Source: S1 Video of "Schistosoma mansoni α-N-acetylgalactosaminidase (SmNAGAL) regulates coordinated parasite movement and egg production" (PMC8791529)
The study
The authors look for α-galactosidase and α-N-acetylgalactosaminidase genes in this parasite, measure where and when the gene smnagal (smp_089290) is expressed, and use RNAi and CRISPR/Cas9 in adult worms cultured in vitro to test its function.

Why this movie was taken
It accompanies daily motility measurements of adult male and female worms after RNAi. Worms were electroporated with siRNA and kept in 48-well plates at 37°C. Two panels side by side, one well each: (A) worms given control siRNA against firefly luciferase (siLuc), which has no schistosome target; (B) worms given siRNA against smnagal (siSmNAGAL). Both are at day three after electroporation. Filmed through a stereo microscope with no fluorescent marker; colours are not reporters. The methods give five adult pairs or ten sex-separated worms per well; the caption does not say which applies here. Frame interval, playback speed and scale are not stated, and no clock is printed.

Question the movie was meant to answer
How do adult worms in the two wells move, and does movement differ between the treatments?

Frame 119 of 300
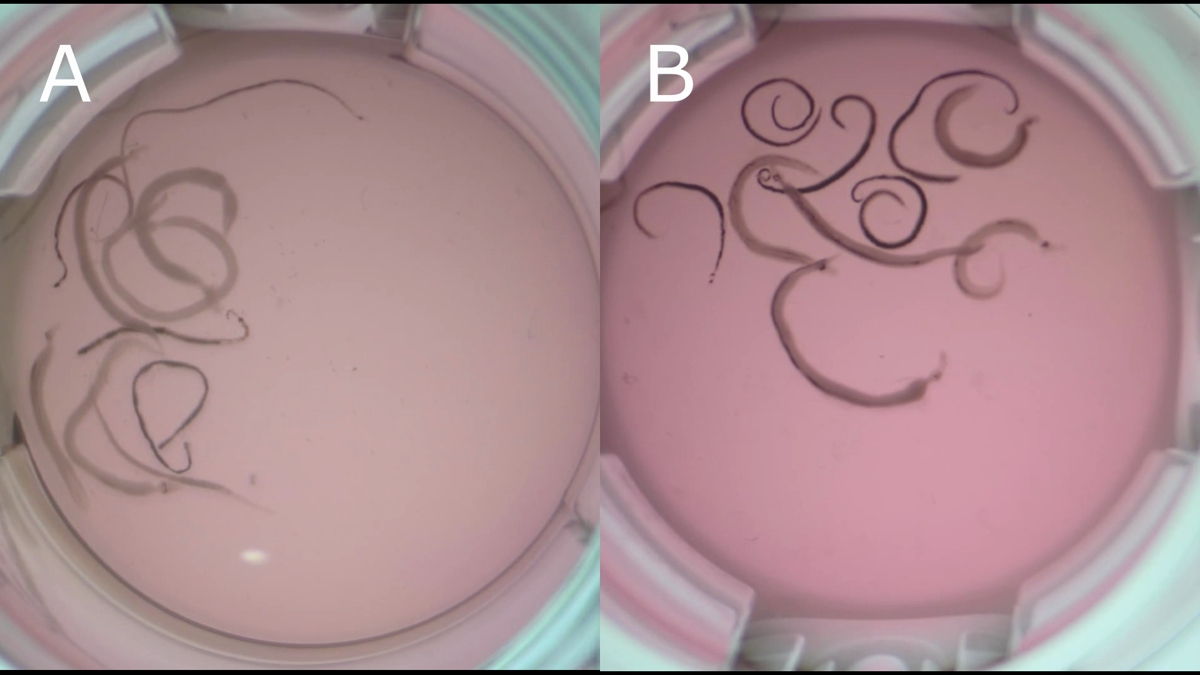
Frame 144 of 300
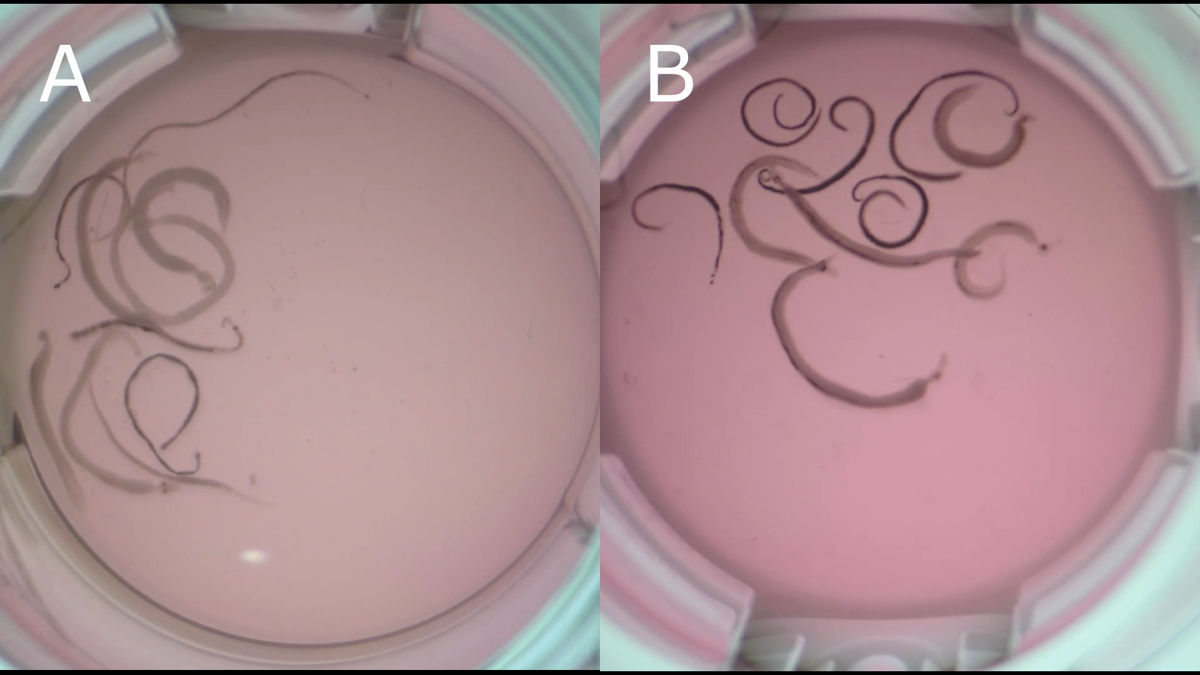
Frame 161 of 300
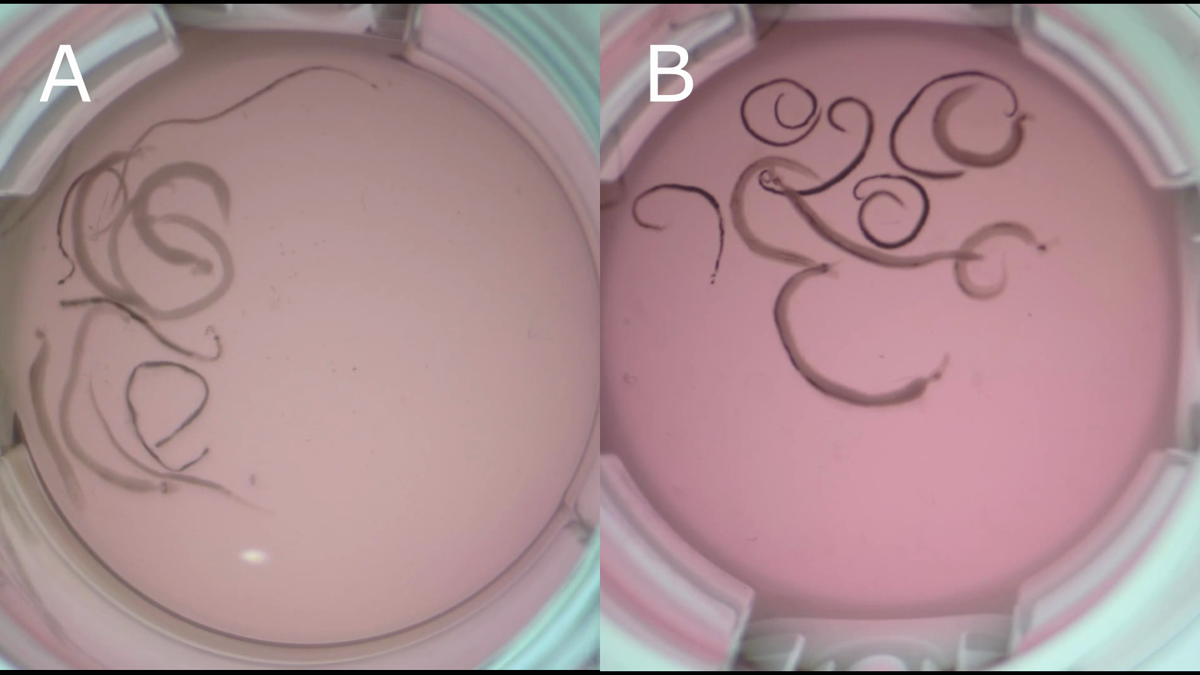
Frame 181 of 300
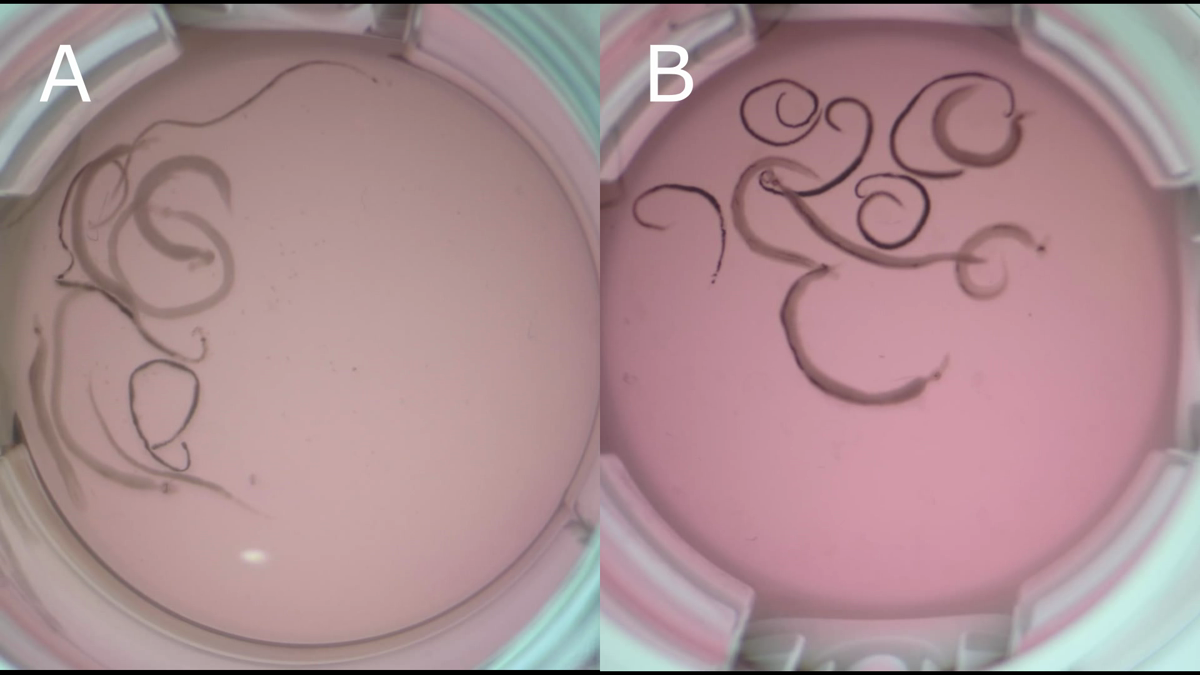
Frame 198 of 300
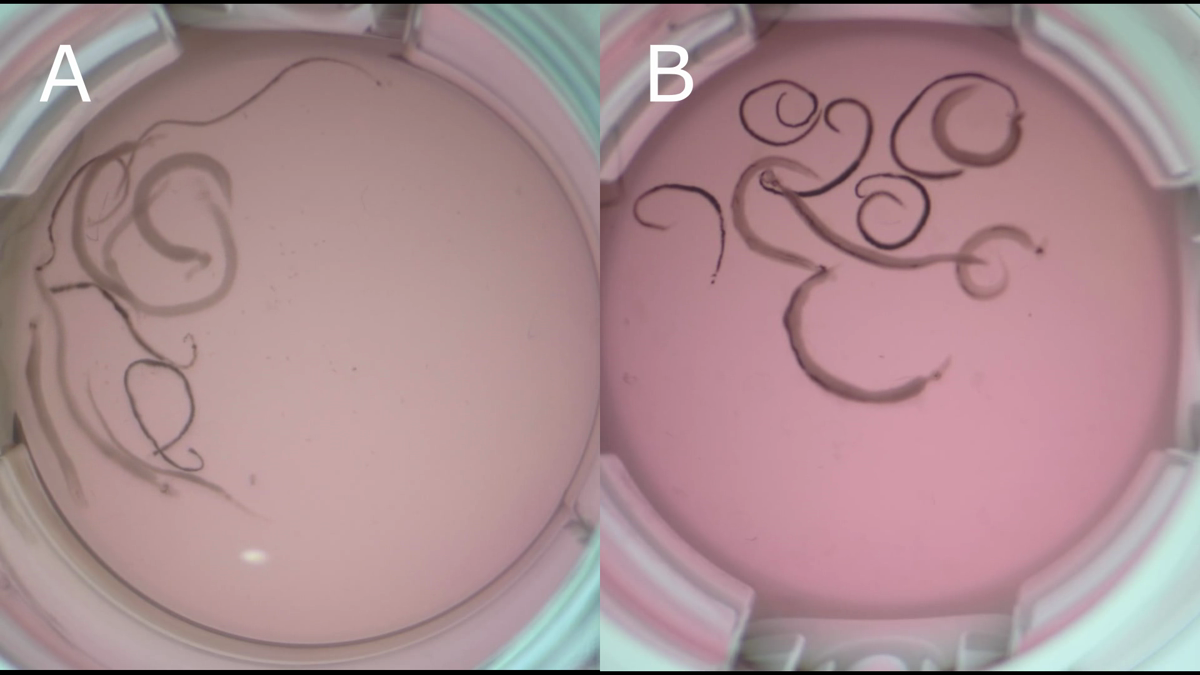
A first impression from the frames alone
Treated female performs a control-like curl and release, but stretched in time. Seen: the arched treated female curls one free end slowly (about 115-230) and then reopens it, still incompletely, by 300. The looped siLuc female curls and releases her free end in roughly 50-60 frames. Inference: the deficit may include slowed contraction and slowed relaxation, not just fewer movements started. Slow relaxation points to calcium clearance, muscle energetics or neural release as candidates, whereas a pure initiation defect would leave rare curls at normal speed. One treated cycle is seen, and the two recordings may not share a frame rate.

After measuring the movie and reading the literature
Treated fluke moves less, slower, with pauses
A treated female blood fluke curled in two small steps with a long pause between them and then reopened; she turned more slowly than an untreated female's large swings, but no more slowly than that untreated worm's one isolated small bend.

What the film cannot supply comes first: the recording rate is unknown, there is one well per treatment, and nothing reports muscle, nerve or calcium. Only the shape of movements can be tested.

A schistosome bends by shortening one side of its body and then undoing the bend. The reader saw one treated female do this in apparent slow motion and suggested slowed contraction and relaxation. The movement is there. Tracking the direction of her tip shows a 31-35 degree step, a nearly still hold of about 60 frames, a 41-44 degree step and a 59-63 degree reopening. The apparent curl of more than 100 frames joins two steps across a pause. She ends close to her posture at frame 1, so reopening is incomplete only against frame 95.

The looped control female makes three larger swings, curling in 11-27 frames and releasing in 13-25; treated steps last 16-22 and the treated release 31-32. An even stretch would lengthen everything alike. Instead the whole curl is 3.9-8.1 times longer and the release 1.3-2.3 times.

Equal duration is not equal speed, however, because the treated steps are smaller. At a matched 25 degrees, 4 of 4 treated movements, from two worms, need 9-16 frames, and 6 of 6 large control movements need 4-6. Thus slower bending is seen in both directions, which supports part of the reader's inference and nothing specific to relaxation. Two results limit it. The control's one isolated small bend needs 18 frames, so small bends may be slow in any worm. And a control male uncoils over about 50 frames, judged by eye.

Unequal recording clocks remain possible. Nearly matching repeated-frame patterns suggest equal file rates but not equal camera rates, and the control also pauses, so the treated pause does not settle it.

Across the well, median edge speed is about five times lower in the treated panel, in line with the paper's day-3 curve. Its scoring class of slowed activity and its proposed neuromuscular cause already cover the biology; its day-3 scores shift little in females, and enzyme activity falls less in females than in males. The searches found no kinetic measurement for this gene.

Conclusion: seen, in one treated cycle, are smaller and slower bends with a long pause. An evenly stretched cycle is not supported. The cause, relaxation included, is untested, and the claim extends to these worms only.

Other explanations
1. Different recording clocks (about 15%). For: acquisition rate and exposure are unknown and tint differs. Dividing treated times by 2-3 would bring the steps near the control's small steps, and the control also pauses (about 10 frames in curl 3; quiet in frames 222-257), so the pause does not rule this out. Against: both panels carry nearly the same one-in-six repeated-frame pattern, slipping by a frame in frames 104-150, which suggests equal nominal file rates; it cannot show the true camera rate. The paper's replicated assay shows reduced movement independently of this film.

2. Variation between worms, bend size and crowding (about 10% as the sole cause). For: 1 of 7 control movements measured is as slow as the treated ones; a control male stays coiled from about frame 100 to 200 and uncoils over about 50 frames, by eye. S9 shows only a small day-3 difference in females. Against: whole-well speed differs about 5-fold.

3. Specific slowing of relaxation (about 10%). For: treated openings take 31-32 and 37-40 frames against 13-25 in 3 of 3 control releases. Against: at matched angle the treated curls are slowed at least as much as the openings (12-16 frames against 9-11 for 25 deg), so nothing singles out relaxation; opening can be active bending by opposing muscle (general knowledge).

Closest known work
PMC8791529 (opened in passages): same film and knockdown; reports reduced and slowed movement and proposes neuromuscular impairment. What is left as new is only the single-worm breakdown into steps, pause and speed, in one treated cycle.

PMC3894222 (opened in passages): serotonin receptor RNAi; larvae much slower and unable to elongate fully, read as a neuromuscular change. Different gene and stage for that detail; no rise and release split in the passages read.

PMC7284125 (opened in passages): compound screen on schistosome motility; same kind of readout, no RNAi of this enzyme.

PMC10566010 and PMC7619502 (not opened; abstract openings only): galectins and motility; alpha-mannosidase inhibition in live worms. Glycan link only.

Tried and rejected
My first conclusion, that treated steps are ordinary in timing, was narrowed: the amplitude-matched test went against it. My argument that a slow clock could not explain the pause was withdrawn because the control pauses too. Peak speed divided by amplitude had overlapped the control for the steps (0.052-0.063 against 0.048-0.084), but it mixes bends of unlike size and is not used as proof of normal speed.

Bend angle between adjacent segments was rejected for false jumps; tip heading was stable over 9 settings. A check returned nothing. Tracking of the control hook, control top-left tip and the looped control's inner end lost too many frames. Raw frame difference was not used as speed because of keyframe pulses and repeated frames.

